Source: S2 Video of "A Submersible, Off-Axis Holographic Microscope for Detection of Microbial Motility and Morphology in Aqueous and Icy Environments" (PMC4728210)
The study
The authors built a submersible off-axis holographic microscope and used it on unstained samples from sea ice near Nuuk, Greenland, to test whether direct imaging can serve to detect life in icy environments.

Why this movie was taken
It is one of the example recordings of eukaryotic microorganisms in Malene Bay brine; the species is not identified. It probably matches a figure example that the text calls new ice and the figure legend calls sackhole brine. Liquid was injected into a thin sample chamber kept near brine temperature (about -4 °C in the field). There is one greyscale panel, with no stain or label, made with 405 nm laser light. Holograms were generally reconstructed at a single depth and median-subtracted; whether this movie shows amplitude or phase is not stated. Chlorophyll absorbs at 405 nm and looks dark. Objects away from the reconstructed plane look blurred or ringed, and laser speckle gives a grainy background. Liquid in the chamber can drift, carrying objects passively. The camera can record up to 15 frames per second; this movie's frame interval and scale are not given.

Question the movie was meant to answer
What objects are present in the sample, and does any of them move independently of the surrounding liquid?

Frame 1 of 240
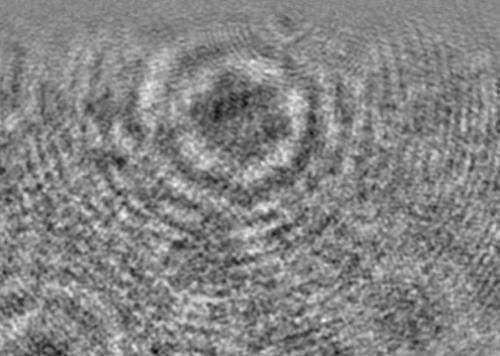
Sea-ice brine is the salty liquid left in pores and channels as seawater freezes. In other studies Arctic sea ice holds attached pennate diatoms, flagellates and, in one case, a bloom of a phototrophic ciliate (PMC6606610). Diatoms there harvest the weak light with chlorophyll and mostly drift or glide on surfaces. Flagellates and ciliates swim by beating flagella or cilia driven by dynein motors, and cold slows this without necessarily stopping it: even a temperate green alga kept swimming in supercooled medium at about −8 °C, more slowly (PMC10972011). The recording asks whether any body here moves under its own power, which would show as a path or speed that differs from that of neighbours carried by the same liquid.

At the start, one large body dominates the sample, with a dark, uneven centre inside several rings, so it lies away from the reconstructed plane and its true outline, size and any appendages are hidden. It is probably a eukaryotic cell, and the darkest patch could be a pigmented plastid absorbing the 405 nm light, but defocus alone can darken a centre, and a mineral grain or bubble is not excluded. A much smaller, faint smudge with weak rings lies just above the large body's outer rings, and another ringed body is partly out of view at the lower left; both are also out of focus. Bacteria-sized cells could not be told from speckle. A single frame cannot show whether anything is swimming, drifting or alive.

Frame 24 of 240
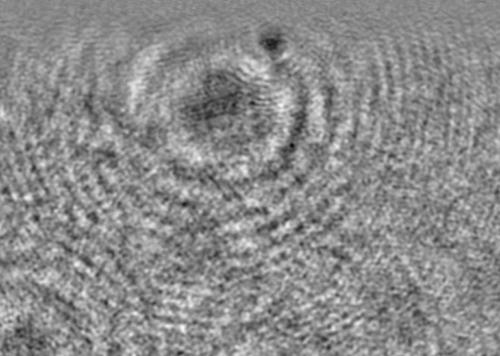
The small body that began as a faint smudge is approaching the reconstructed plane beside the large one. Its rings have drawn in to a compact dark spot at the large body's upper edge, and it has darkened more than the surrounding speckle has, so at a fixed reconstruction depth it has probably changed depth. Its darkness would fit a pigmented cell absorbing 405 nm light, but a mineral grain coming into focus could look similar.

The large body and the ringed object at lower left both shift slowly left and slightly up, as passive drift in moving brine would carry them. The small body shares the leftward shift but moves downward, mostly gradually. That difference is the first hint of independent movement, perhaps flagellar or ciliary swimming, yet sinking or flow that varies with depth could also produce it. The large body's interior looks altered, but the neighbour's fringes now cross it, so internal change cannot be inferred.

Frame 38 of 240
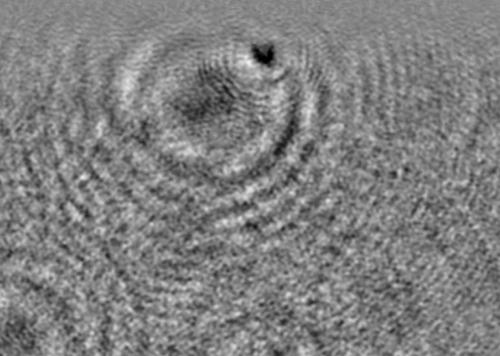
The small body keeps crossing the drift slowly and steadily, while its neighbours appear simply carried by the brine. All three bodies move left by nearly the same amount, so that component is probably shared flow. Only the small body also descends in the image, in small, even steps without a dart, turn or pause. That steadiness fits settling or depth-dependent flow at least as well as flagellar or ciliary swimming, so independent movement is still unproven.

The small body has also become sharper, with a notch in its upper edge by the end, so it has probably come closer to the reconstructed plane. Its deepening darkness is weaker evidence for that, because the background contrast also rises as it leaves the image's upper margin. Two pigmented plastid lobes, or a groove like those where flagella emerge in many flagellates, could produce that outline, but so could an irregular grain, or the body rotating. No flagellum is resolved. The large body stays defocused, and the stripes crossing its dark centre spread from the neighbour, so they say nothing about its own contents.

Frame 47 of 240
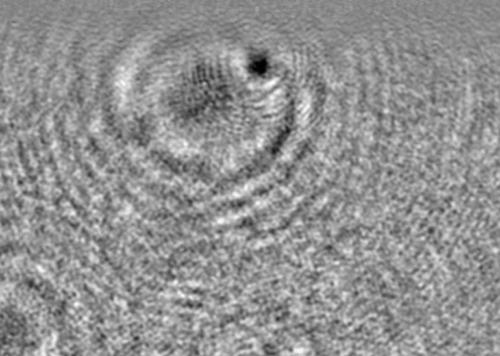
The small body is probably turning as it travels, or shifting slightly in depth. The notch in its upper edge shallows step by step and is gone by the end, leaving a compact, slightly ragged dark spot. A cell that rolls as its flagella or cilia beat would show a groove or a gap between plastids only from some angles, but an irregular grain tumbling in sheared brine would do the same, and a small loss of focus could also fill in the gap. The notch therefore cannot yet be treated as a flagellar groove.

Its path has not changed character: it keeps descending past the large body without a dart or reversal, while sharing the leftward drift of its neighbours. Swimming remains possible but unproven. The bands strengthening beneath it are probably its diffraction fringes overlapping the large body's rings, not an appendage. The large body only drifts, still out of focus.

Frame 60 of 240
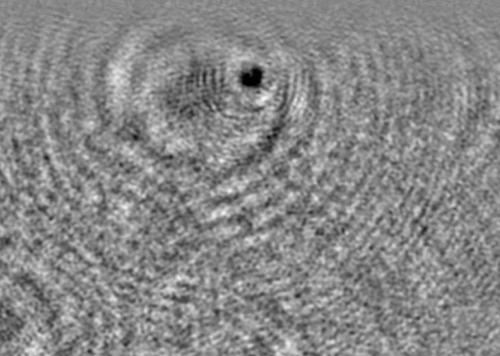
The small body has regained its notch, so the indentation is probably a lasting feature that turning or a change in focus hid for a while. The edge is compact at first, then indents again step by step, leaving a sharper, two-lobed shape with the cleft toward its upper left. A rolling cell with a groove or paired pigmented plastids would do this, but so would a slowly tumbling grain. A single loss and return is not enough to establish a regular roll, which would favour flagellar or ciliary propulsion. The sharper edge could mean that the body has moved closer to the reconstructed plane, but background contrast also rises along its path, which would sharpen it without any change in depth.

Its travel remains even, downward across the leftward drift it shares with the large body, with no burst, stop or turn. Settling or depth-dependent flow still explains that path as well as swimming does. The large body simply drifts out of focus, and the stripes across its centre follow the neighbour's fringes.

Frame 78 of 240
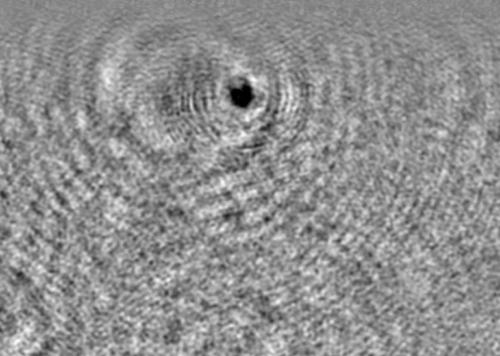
The small body keeps changing its outline as it travels, which strengthens the case that it is turning. The side cleft closes as the body becomes taller and narrower at the top, then the body broadens again and ends with blunt lobes around a shallow dent nearer its top. A cell with a groove or several pigmented plastids could look like this as it rolls, and so could an irregular grain tumbling in sheared brine. The dent may not be the same cleft, so no direction or period of rotation can be read. Its dark core stays sharp, so it remains close to the reconstructed plane.

Its motion gives no new sign of propulsion: it descends in nearly equal steps and moves left about as far as the large body. A swimmer could hold such a course, but settling or depth-dependent flow needs no flagella or cilia. The large body's lower arc breaks up where its neighbour's fringes cross it, which is probably interference rather than a change in that body.

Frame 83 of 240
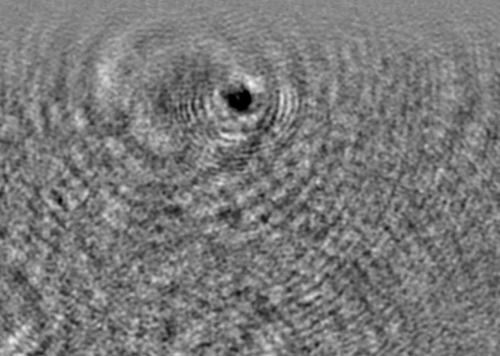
The small body is probably still turning, now partly out of the image plane. The dent in its upper edge narrows to a slit and is nearly gone by the end, while its left shoulder draws out into a blunt point. Because the dent stays near the top as the shoulder extends sideways, the outline is not simply spinning in the image. A cell with a groove and unevenly placed plastids would present such successive views as it rolled, but so would an angular grain tumbling in sheared brine, so this does not reveal flagellar or ciliary propulsion.

The body keeps its even descent and the slow leftward drift shared with the large body, without a burst or turn.

A tiny dark spot flanked by bright streaks has also become distinct at far left, below the large body, and stays in nearly the same place. It may be a small cell or particle coming into focus, but it is close to speckle size and has been followed too briefly to judge its motion.

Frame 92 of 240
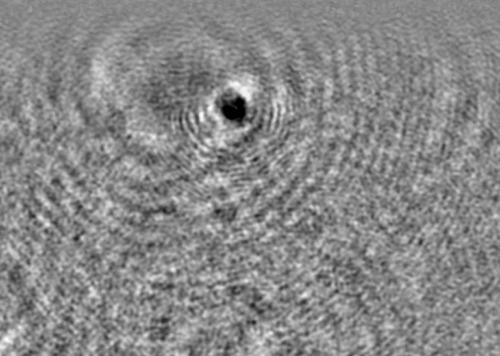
The small body is probably still rolling, and it now shows a paler part beside its dark core. The slit in its upper edge reopens into a clear notch, the drawn-out left shoulder shortens, and then the upper-left lobe fades to grey while the lower right stays almost black. In a cell, that contrast could be thinly pigmented cytoplasm turning into view beside a plastid that absorbs strongly at 405 nm. A lobe tilting out of the reconstructed plane, or a thinner edge of a mineral grain, could fade the same way, so the grey area is only weak support for a cell.

The course is unchanged: the body descends evenly and shares the large body's leftward drift, so turning has not been accompanied by any visible change in speed or direction. Flagellar or ciliary swimming remains unproven.

The tiny spot noted at far left has dissolved into streaks, so it was probably speckle, or a particle only briefly in focus.

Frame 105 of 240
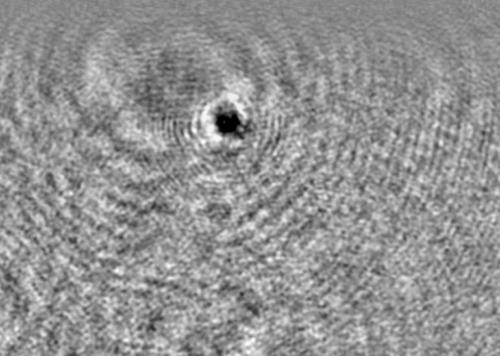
The small body probably has a translucent part beside its dark core, because the paler region at its upper left persists as the body travels. It becomes a rounded grey cap with a thin dark edge, still there but smaller at the end. Cytoplasm around a plastid that absorbs at 405 nm could look like this. The crisp edge makes simple loss of focus a less likely cause, but a translucent grain or an interference rim remains possible.

A short bump at the lower right also resolves into tiny dark beads that travel with the body, then pale and merge into a grey fringe beside the core. They could be granules, a small surface projection or stuck debris turning through view, or merely part of the diffraction pattern. They are too short and brief to call a flagellum.

The body's even descent and leftward drift continue while the large body shifts left and slightly up, so the paths still diverge, without proof of swimming.

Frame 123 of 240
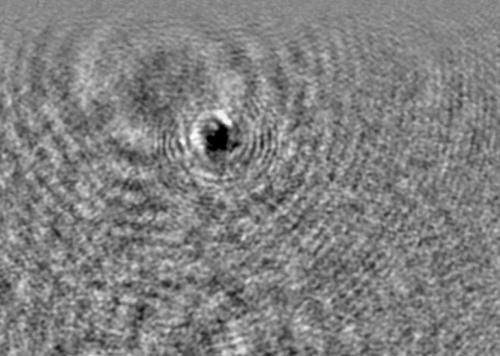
The small body probably carries a lasting projection or attached particle at its lower right. The beads there blur into a grey fringe, return beside the core, and end as a short dark point. Coming back at the same place after being lost makes a chance speckle less likely, but a recurring diffraction pattern is still possible, and nothing long or beating enough to be a flagellum is resolved.

The paler cap stays at the upper left while its interior changes, ending as a thin dark rim curving around a bright gap beside the core. Clear cytoplasm or a groove next to a plastid absorbing at 405 nm could look like this, as could a translucent, angular grain. Because cap and projection keep their sides, the body is probably rocking, or rolling about a line between them, rather than spinning in the image.

It still descends evenly while moving left about as far as the large, defocused body, so swimming remains unproven.

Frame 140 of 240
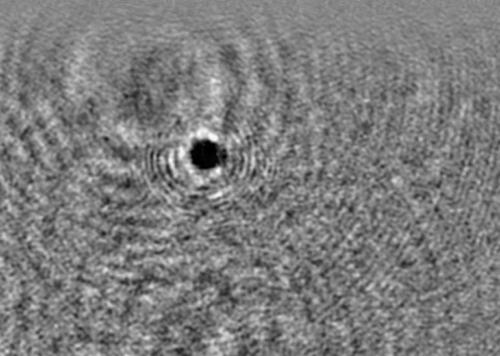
The small body is probably rolling so that its strongly absorbing part now faces the viewer. The paler cap shrinks into a bright rim, the core passes through an angular, several-pointed outline with a shallow cleft at the top, and the cleft then fills to leave a broader, nearly round and evenly dark disc. A large or lobed plastid absorbing at 405 nm, turning in front of clearer cytoplasm, would produce this sequence, but so would a tumbling opaque grain or a small change in depth. The loss of the cap weakens my earlier reading of it as a lasting translucent part, since it could be seen only from some angles or be an interference rim.

The projection at the lower right fades to a grey fringe, and small dark beads end beside the core's right edge, again too short to call a flagellum. The body still descends evenly, moving left about as far as the large, defocused body, so this change in outline brings no visible burst or turn that would indicate swimming.

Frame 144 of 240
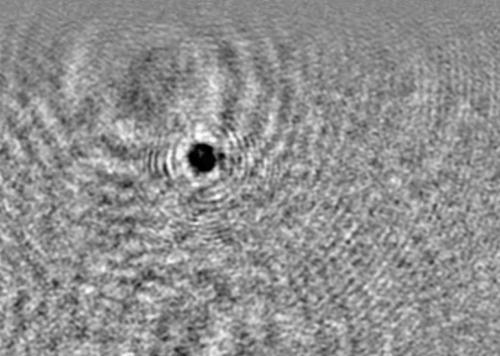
The small body is probably still rolling, because its evenly dark face lasts only briefly. A small grey patch opens inside the upper part of the disc and becomes clearer by the end, while the dark area narrows slightly. In a cell, this could be a gap between plastids or a patch of clearer cytoplasm turning toward the viewer, with pigment absorbing the 405 nm light around it. A pit or thin spot in a mineral grain, or interference within the disc as its depth changes slightly, could look the same.

The beads at the right edge merge into one dark point that stays beside the body as it travels, with a paler gap between them at the end. That supports a short projection or an attached particle more than passing speckle, but shows no beating flagellum. The body still moves down and left without a burst or turn, while the defocused large body barely shifts, so swimming remains unproven.

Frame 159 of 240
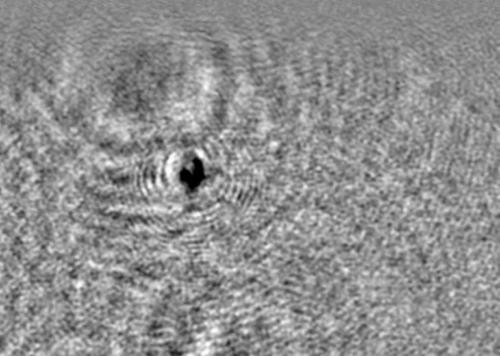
The small body is probably rolling its pale region from the face out to the edge. The grey patch within the disc becomes a thin curved mark as the body narrows. The upper-left side then pales behind a faint rim and finally opens into a cleft between two unequal dark lobes. This continuous sequence makes a real gap or thin region more likely than passing interference. It could be a groove or clear cytoplasm beside a plastid absorbing at 405 nm, though a pitted grain turning in the brine would also fit. The cleft resembles the one seen much earlier, but the intervals give no clear roll period.

The dark point at the right edge flattens into a crescent and fades to a grey fringe, while a short dark tip appears beneath the body and persists. No flagellum is resolved. The body still descends evenly, moving left about as far as the defocused large body, so swimming remains unproven.

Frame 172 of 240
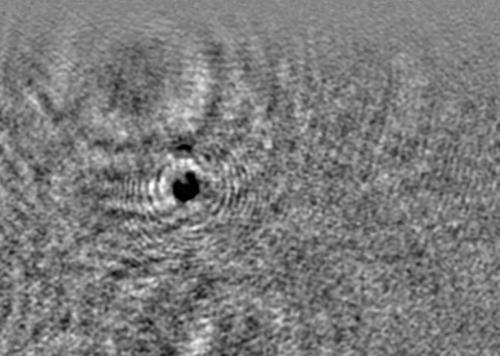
The small body is probably still rolling, because the cleft between its unequal lobes fills toward a rounder dark disc, then reopens nearer the top, pinching the upper-right lobe into a knob. The cleft has now filled and returned several times without showing a regular roll, and each time it has opened on the upper side, the side trailing the descent. A cell rolling about its direction of travel, with a groove beside an absorbing plastid at its rear, would present these views. A grain tumbling freely should carry the notch round to the leading side, so that reading is weaker, although a lopsided grain that settles heavy end first could also hold it there. The bright rim always lies on the upper side too, so part of the effect may be an asymmetric diffraction pattern. The dark tip beneath the body blurs to a grey fringe and is lost by the end.

A separate dark crescent strengthens just above the body, along its recent path. It could be a particle coming into focus, but it lies where the two bodies' rings overlap, so interference is at least as likely; nothing shows it being shed or joined to the body by a flagellum.

The small body still descends evenly while moving left about as far as the defocused large body, so swimming remains unproven.

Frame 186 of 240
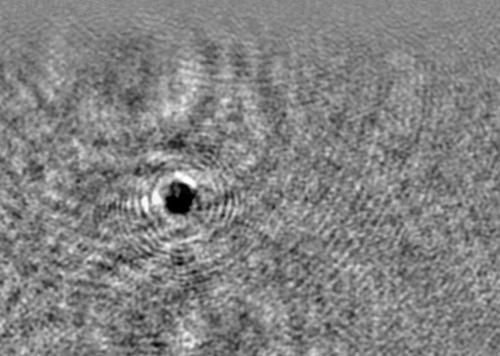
The small body is probably still turning, bringing its cleft from the edge back onto the face toward the viewer. The open notch beside the upper-right knob narrows and greys, the knob merges into a rounder dark disc, and a pale patch is left enclosed in its upper part, clearest at the end. This roughly reverses the earlier passage of a pale patch from face to edge, so the body may be rocking or may have completed a roll; these views cannot separate the two. A groove or clear cytoplasm among plastids absorbing at 405 nm would fit, as would a pitted grain tumbling in sheared brine.

The dark crescent above fades and falls behind, sharing the leftward drift but not the descent. That argues against an attached flagellum and fits interference or a separate particle losing focus.

The small body still descends evenly while drifting left with the defocused large body, so turning brings no visible burst or change of course, and swimming remains unproven.

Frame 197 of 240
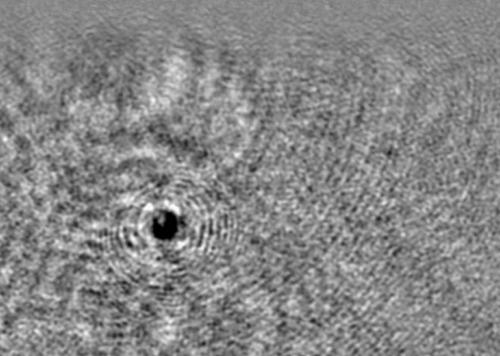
The small body probably keeps rolling along the same course, although the interval ends with an abrupt step down and left that looks at first like a burst. In that one step it covers about 12 of its usual steps without changing direction, and the defocused large body covers a similar number of its own usual steps, left and slightly up. A gap in the recording is therefore the likeliest cause. A pulse of brine flow should have swept both bodies the same way, and a flagellar or ciliary dart would not have moved the neighbour.

Before the step, the pale patch breaks open at the upper edge, shrinks to a small speck and fills in, leaving an almost evenly dark disc with a short dark point at its right side. Afterwards a pale patch lies in the upper left again and the point has become a grey fringe. A gap among plastids absorbing at 405 nm could turn away and return like this, as could a pit in a turning grain. The missing stretch hides how it returned, and swimming remains unproven.

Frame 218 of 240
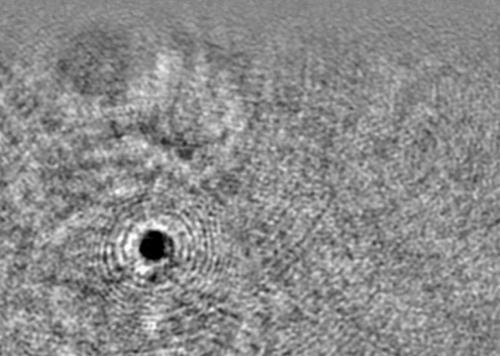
The small body is probably still rolling, turning its pale region from the face toward the upper-left edge and then out of view. The enclosed patch breaks into small pale marks, becomes a shallow grey cleft and cap at that edge, then gives way to a nearly round, evenly dark disc. Clearer cytoplasm passing behind a plastid that absorbs at 405 nm would fit, but so would a pitted grain turning in the brine. The dark point at its right edge sharpens, fades to a grey fringe, and still shows no beating flagellum.

The body does not rest midway: the recording holds one identical view over frames 212–217, and the longer step that follows makes up part of the held time. The large body advances in the same step, so the stop and restart are timing faults and say nothing about propulsion. The rounded dark patch that grows clearer above and to the left is the large body's own centre, followed continuously from the start and now free of its neighbour's fringes, but it is still too defocused to identify. A bright band and dark streaks persist on its lower right and could be its remaining rings or another defocused object. Swimming remains unproven.

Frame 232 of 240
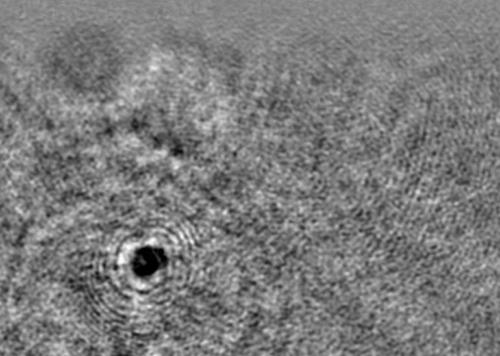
The small body is probably still turning, bringing an uneven part of itself into view. Its smooth dark disc first gains a tiny pale speck at the centre, then several pale marks. Meanwhile, the grey fringe on its right darkens into knobs that join the core, leaving a broader body with an upper-right lobe. Several plastids absorbing at 405 nm, with clearer cytoplasm between them, would look like this, and so would a rough, pitted grain. The first central speck could be interference behind a round, slightly defocused disc, but the later off-centre marks and lobed edge fit that less well. Because the fringe becomes part of the outline, the point I called a projection may be the edge of a lobe.

The body still descends gradually with the shared leftward drift, so swimming remains unproven. The large body's rounded dark centre keeps drifting left, still out of focus, and the gap between the two bodies widens further.

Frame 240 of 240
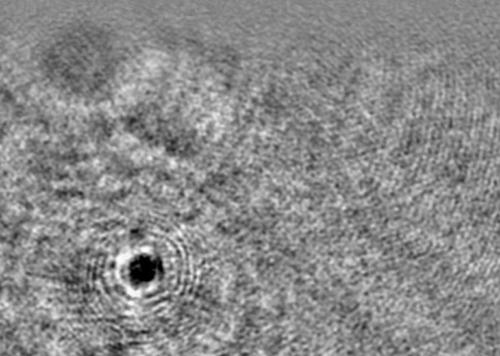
The small body is probably still rolling as the recording ends, carrying its upper-right lobe toward the edge. That lobe first stands out as a knob behind a thin pale slit, then narrows to a dark strip along the right side, while the pale marks in the core become fainter. Only three new views cover this stretch, because one is held until a final, longer step, so the last change in outline is seen only once. Lobed plastids absorbing at 405 nm with clearer cytoplasm between them would fit, as would a rough grain turning in the brine. A small dark spot also appears just above the body, but it lies among its rings and is seen only at the end, so it may be interference and cannot be called a flagellum.

The body keeps descending while sharing the leftward drift of the large body, whose rounded, defocused centre stays far above it, and there is no dart or reversal. Across the movie its path clearly differs from its neighbours', and its pale side has mostly stayed on the upper, trailing side, as a swimmer rolling about its direction of travel could show. A heavy-ended grain or cell settling along a steady line, or flow that varies with depth, remains possible, so neither life nor swimming is proven here.

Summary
Sea-ice brine is a cold, salty habitat where, in other studies, pigmented algae, flagellates and ciliates live, some swimming by dynein-driven flagella or cilia. Here the brine probably carries everything slowly left. A large body, defocused throughout, drifts left and slightly up from frame 1 to 240, as a passive object would; the rounded dark patch at the end is its own centre. A smaller body, faint in frame 1, comes into focus by about frames 24–38 and stays close to focus. It shares most of the leftward drift but descends steadily past the large body, ending far below it. Its outline keeps changing: a cleft opens and closes (frames 38–83), a pale cap appears (92–123), a dark disc follows (140), and pale patches or lobes return (144–240). The cleft and pale parts stay mostly on its upper, trailing side. The body is therefore probably rolling or rocking, perhaps turning pigmented plastids and clearer cytoplasm through view. Its pauses and jumps are timing faults: 55 of the 240 frames repeat the one before, including frames 213–217 and 236–239, and at frame 197 both bodies leap about 12 of their usual steps at once. The real time interval is unknown.

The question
The movie answers this partly. The sample holds one small, strongly dark, irregular body, probably a eukaryotic cell, and a larger defocused body that cannot be identified; another ringed object lies at the lower left early on. Bacteria cannot be told from speckle. The small body moves differently from its neighbours: frames 1, 78, 123, 186 and 240 show its path diverging from the large body's, and the lower-left object also drifts left and up while in view. Flow that varies with depth would have to reverse its up-down direction to explain this, so settling or swimming is somewhat likelier. Independent movement is still not proven. Motion counts as strong evidence of life only when neither the flow nor sinking or floating explains it (PMC8401815), and a steady descent does not exclude sinking, since gravity's direction in the image is unknown. In the study's own Brownian-motion recording (S3), bodies in one field also drift along different directions. In its rapid-eukaryote recording (S1), a body crosses more than one body length per new picture; here the small body moves about one-twentieth of its width, although neither time interval is known. No flagellum or cilium is resolved.

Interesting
First, the small body's cleft and pale patch disappear and return (frames 38–92, 144–186) while keeping mostly to its trailing side; the upper half is paler than the lower in about nine of ten distinct views. That fits rolling about the direction of travel by flagella or cilia better than free tumbling, but a heavy-ended particle could settle in the same posture, and the bright rim on that side may be partly optical. I am fairly confident it turns, but not why, and no regular roll period could be found. Evenly timed recording would show whether the roll has a steady period, and killed cells or beads in the same flow would give the passive comparison.

Second, the pale region beside the dark core (frames 105, 123, 186) could be cytoplasm or a groove next to plastids. My confidence is low, since a pitted grain or interference could match it. Chlorophyll fluorescence, and amplitude and phase reconstructed separately, would test this; in related work at 405 nm, mineral crystals had far higher refractive indices than cells (PMC5610429).

Third, the small body stays near focus from about frame 38 onward while crossing a long distance, so it probably travels mostly within one plane. Its growing dark area is no evidence of growth or approach, because background contrast rises along its path. The course could mean straight swimming, or settling or flow along the chamber. Confidence is moderate for the depth, low for the cause. Reconstructing each hologram through depth, with tracer beads and a known gravity direction, would separate these.

